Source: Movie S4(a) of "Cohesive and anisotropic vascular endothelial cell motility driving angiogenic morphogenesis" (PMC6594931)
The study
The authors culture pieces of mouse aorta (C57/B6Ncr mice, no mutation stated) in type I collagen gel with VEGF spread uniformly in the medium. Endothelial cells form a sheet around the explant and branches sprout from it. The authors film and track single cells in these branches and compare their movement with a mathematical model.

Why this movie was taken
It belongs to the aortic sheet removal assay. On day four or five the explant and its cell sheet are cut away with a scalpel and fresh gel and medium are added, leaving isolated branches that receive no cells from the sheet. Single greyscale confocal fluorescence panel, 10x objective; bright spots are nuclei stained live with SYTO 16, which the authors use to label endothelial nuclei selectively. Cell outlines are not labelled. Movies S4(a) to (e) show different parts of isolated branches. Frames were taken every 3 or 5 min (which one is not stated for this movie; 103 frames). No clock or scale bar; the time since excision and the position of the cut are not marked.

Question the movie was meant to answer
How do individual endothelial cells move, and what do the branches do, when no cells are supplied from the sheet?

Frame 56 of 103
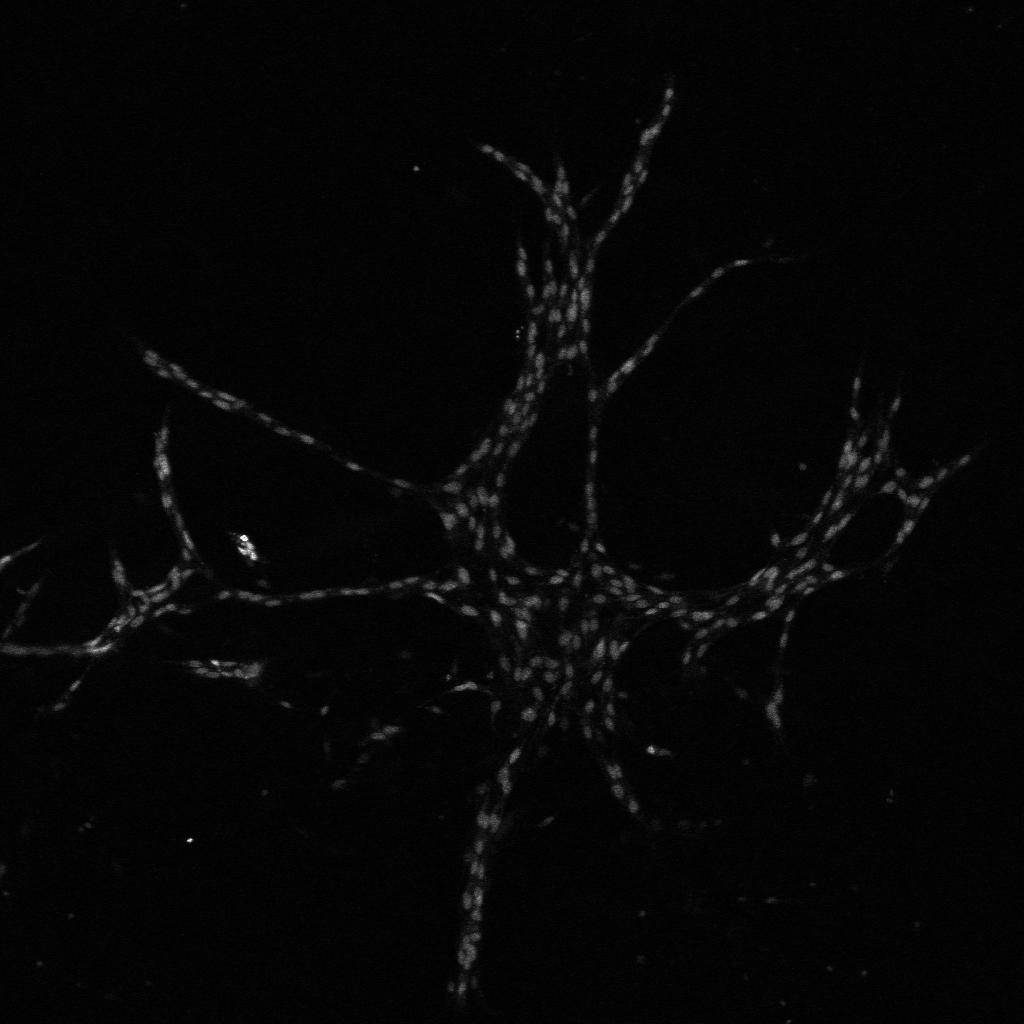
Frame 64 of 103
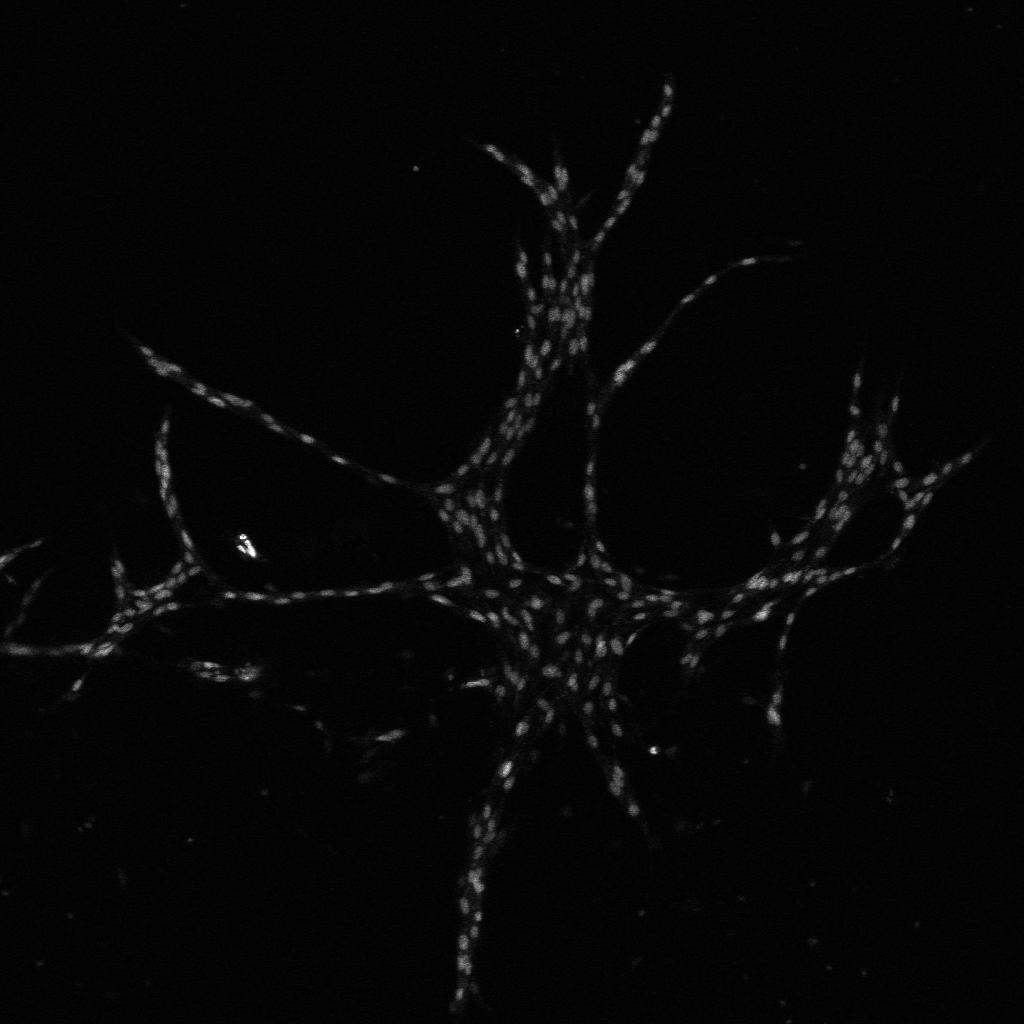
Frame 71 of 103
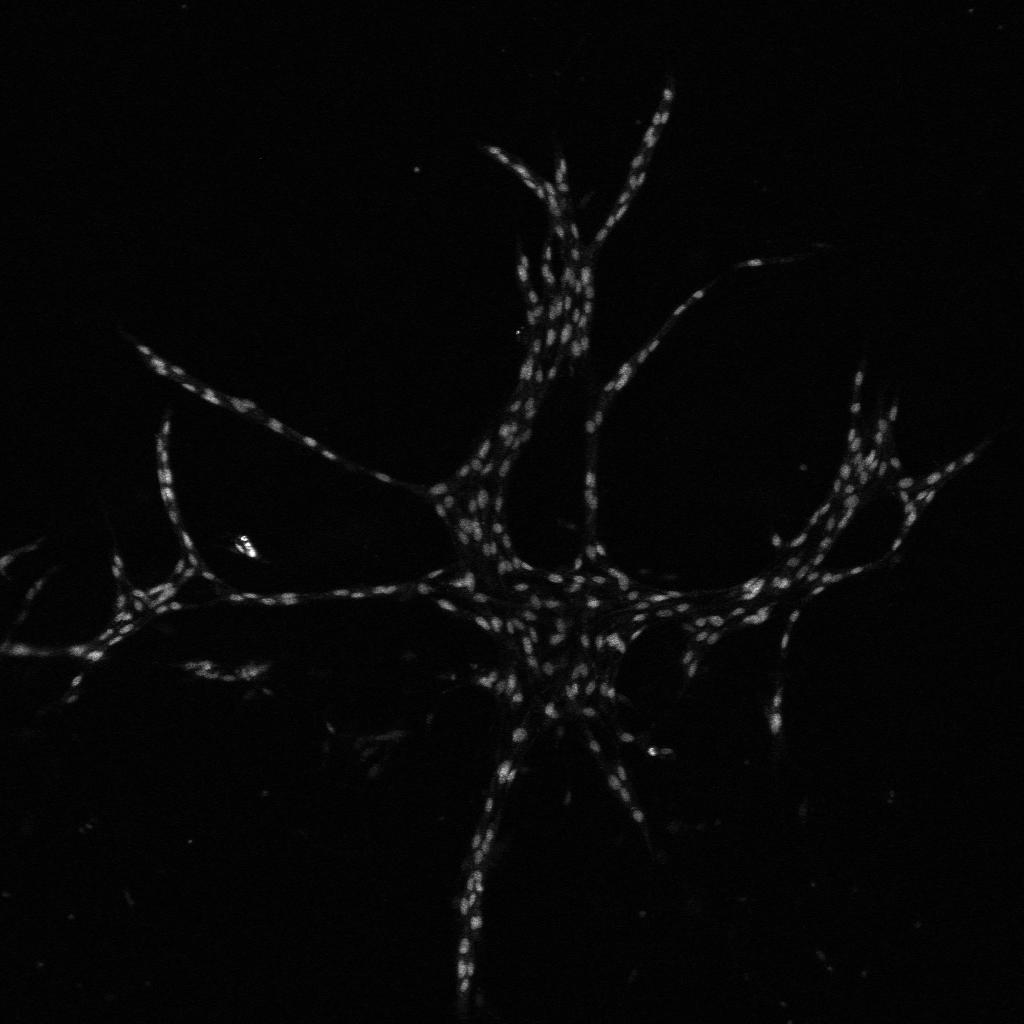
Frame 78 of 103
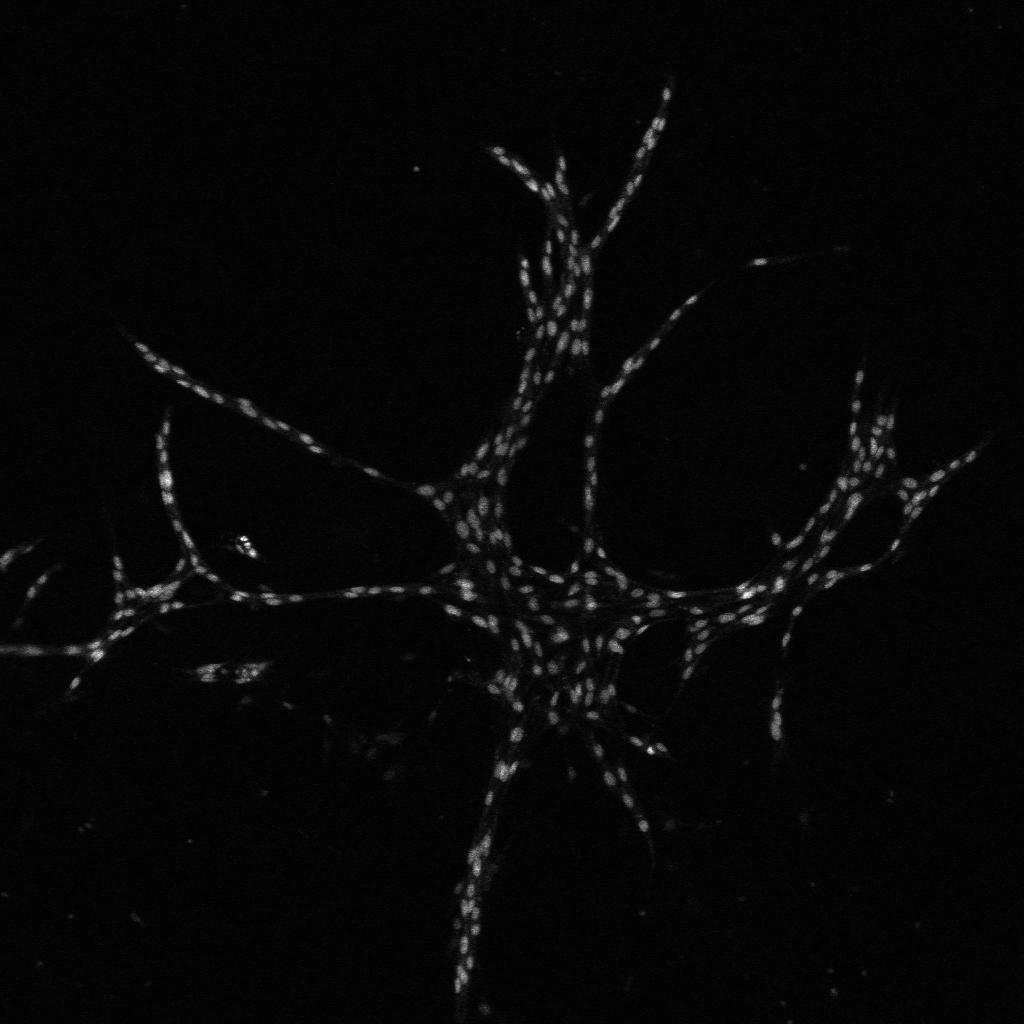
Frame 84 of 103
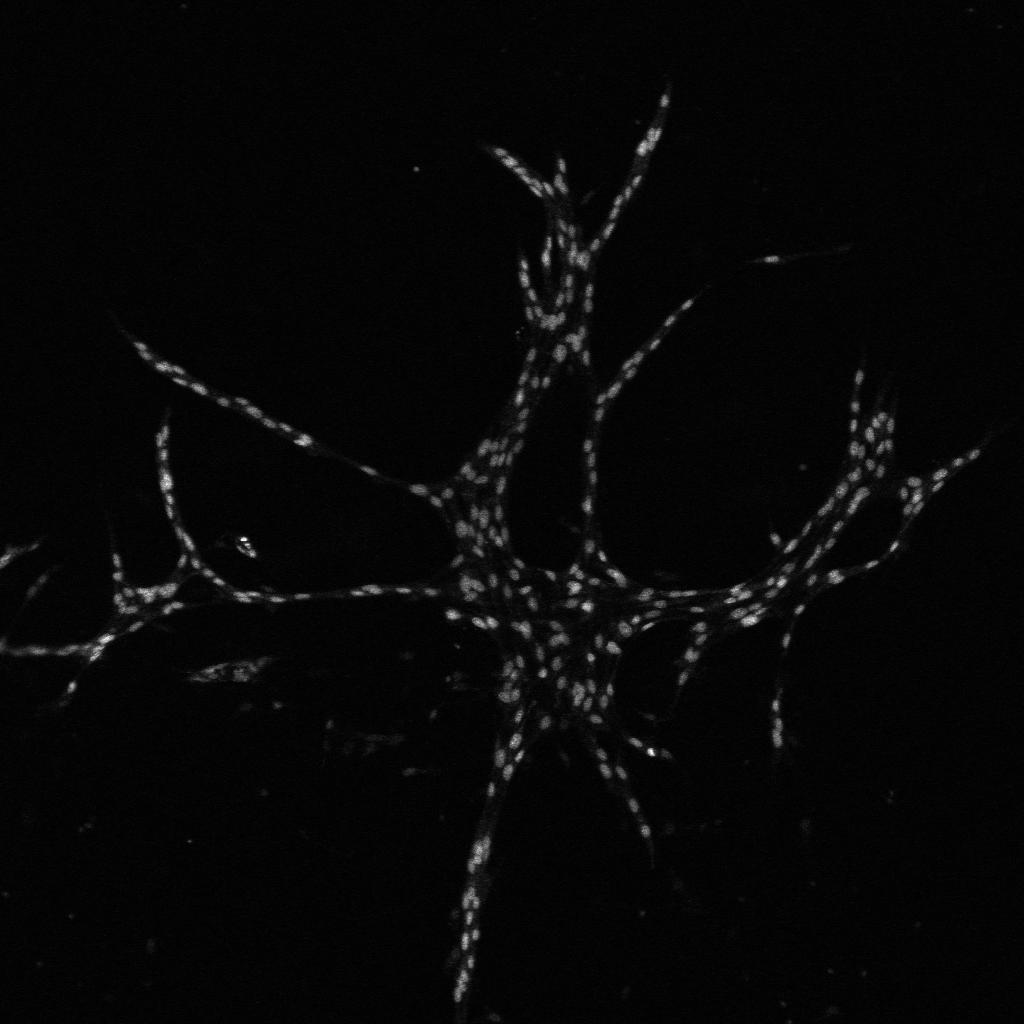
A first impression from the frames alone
A lone front cell keeps advancing while its follower retreats, with a faint body ahead. Seen: the leading nucleus moves outward as the nucleus behind moves toward the fork, leaving a long gap without nuclei; a faint body and fine line lie ahead of the leader. Inference: the front cell moves by its own traction rather than by pushing from behind, and may follow the faint body's collagen track. This is a natural test of whether a leader needs close followers. Detachment is unproven because cell bodies are not labelled.

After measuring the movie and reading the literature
Front vessel cell walks on as link fades
In one side branch of a cut-off mouse vessel sprout, the front cell and the cell behind it moved apart until the visible link between them faded almost to nothing, and the front cell kept moving outward, mostly over ground the branch had already occupied.

The tests that would prove detachment, traction or track-following (membrane label, collagen imaging, cutting the link) are absent, so those parts stay untested. What follows is one event in one branch.

The first reader's observation is real. Two bright nuclei meet in the slender side branch at about frames 42-48 and part. From frame 50 to 102 the front one moves from 194 to 248 px from the fork and the next from 179 to 106. The weak body stain between them falls from 12.8 grey levels above background to about 0.5, against 4-7 for thin filaments nearby. A thick connection is unlikely. A fine fibre is quite possible: the residual is not zero and a strand is measured again in frames 96-103.

The follower moves the other way, so it cannot be pushing. The leader keeps going, at 1.07 px/frame before the link fades and 0.82 just after; a surge to 1.86 comes later, as it passes a faint body. Fading of the link therefore neither stops nor speeds it. The follower's brief fast retreat looks like release of tension, but it began before the bridge was gone and the leader did not jump, so I give recoil little weight. Own traction is an inference.

Most of the advance is regained ground: an earlier front nucleus stood at 226 px in frames 24-36, leaving about one nuclear length as new. There are two faint bodies. A travels ahead, 14-19 px to the side of the leader's later path; B lies on the branch line until overlapped. The fine line is mainly the leader's own process. Re-use of the old branch path explains the route better than following A.

Four other isolated-branch movies gave no second advancing lone cell. The one comparable cell, in S4(b), withdrew after a follower came up, making it 1 of 2. A whole S4(b) branch that lost most of its base link still advanced, but at half speed.

The paper describes U-turns and tip exchange and says cells keep contact; Fig 4 shows another field, and Fig S3 could not be opened. Isolated cells leaving aortic rings, and a model sprout that breaks while its tip migrates on, are in print (PMC4527825). What is left is a single filmed case in mouse, and a limited exception to the contact statement.

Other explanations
1. A thin link persists, so the leader is never fully detached: 0.5 for a fine fibre, 0.05 for a thick connection. For: residual +0.4 to +0.6 and the strand at 96-103. Against thick: thin filaments nearby read +4 to +7.
2. Push from the bright follower: under 0.05. Against: it moves the other way throughout.
3. Leader follows body A's track: 0.1. For: its front process touches A in frames 73-90. Against: paths 14-19 px apart, distance 65-81 px once A is ahead, smoothed speeds correlate at -0.40.
4. Leader re-uses the old branch line (also that of B): 0.6. For: same line as the earlier front nucleus and process, frames 1-40. Untested without collagen imaging.
5. Bridge leaves the focal plane: 0.1. Against: both ends taper into in-focus spurs. Z handling is not stated.
6. Faint bodies are debris: 0.1. Against: A moves over 110 px and changes shape. Probably dim non-endothelial cells as seen in S4(d); identity untested.

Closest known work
Nearest opened: PMC4527825 (passages). Rat aortic ring in collagen: isolated endothelial cells leave the vessel and migrate about 230 um; its model without proliferation has a sprout break under large traction and the tip migrate on. Same: tip separating and continuing. Left as new: a filmed case in mouse with positions of both cells and fading of the link, n=1.
PMC6770602 (passages): mouse aortic ring pericytes move independently of endothelial cells, in bursts; fits the faint bodies, which are unlabelled here.
PMC6594931 (source, opened): U-turns and tip exchange; no break found.
PMC5397864 (passages): nothing on detachment there.
Abstract only: PMC12410839 (single-cell ruptures from cancer strands); PMC4654812 (tip overtaking in models).

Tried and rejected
Speed-up caused by the break: rejected by a check (the 0.82 to 1.39 rise in a check mixed in a later surge). Symmetric recoil: not seen in the leader. Leader and body A moving as a pair: rejected. Drift, repeats and global dimming. Background floor alone, replaced by off-axis and filament controls. First crops missed the branch tip. Peak picking took a faint body for the leader at frame 98; replaced by nearest-peak tracking. A second tip in S4(a) barely moved (x 856-859, y 384-378, frames 56-96), so it gives no comparison for persistence. S4(e) zooms show no clear case. Absolute speeds are not given: scale and interval unstated. Whether the two cells crossed or bounced at frames 44-48 could not be settled. Literature: eight searches (32-34 cover these and close variants, ten in all).

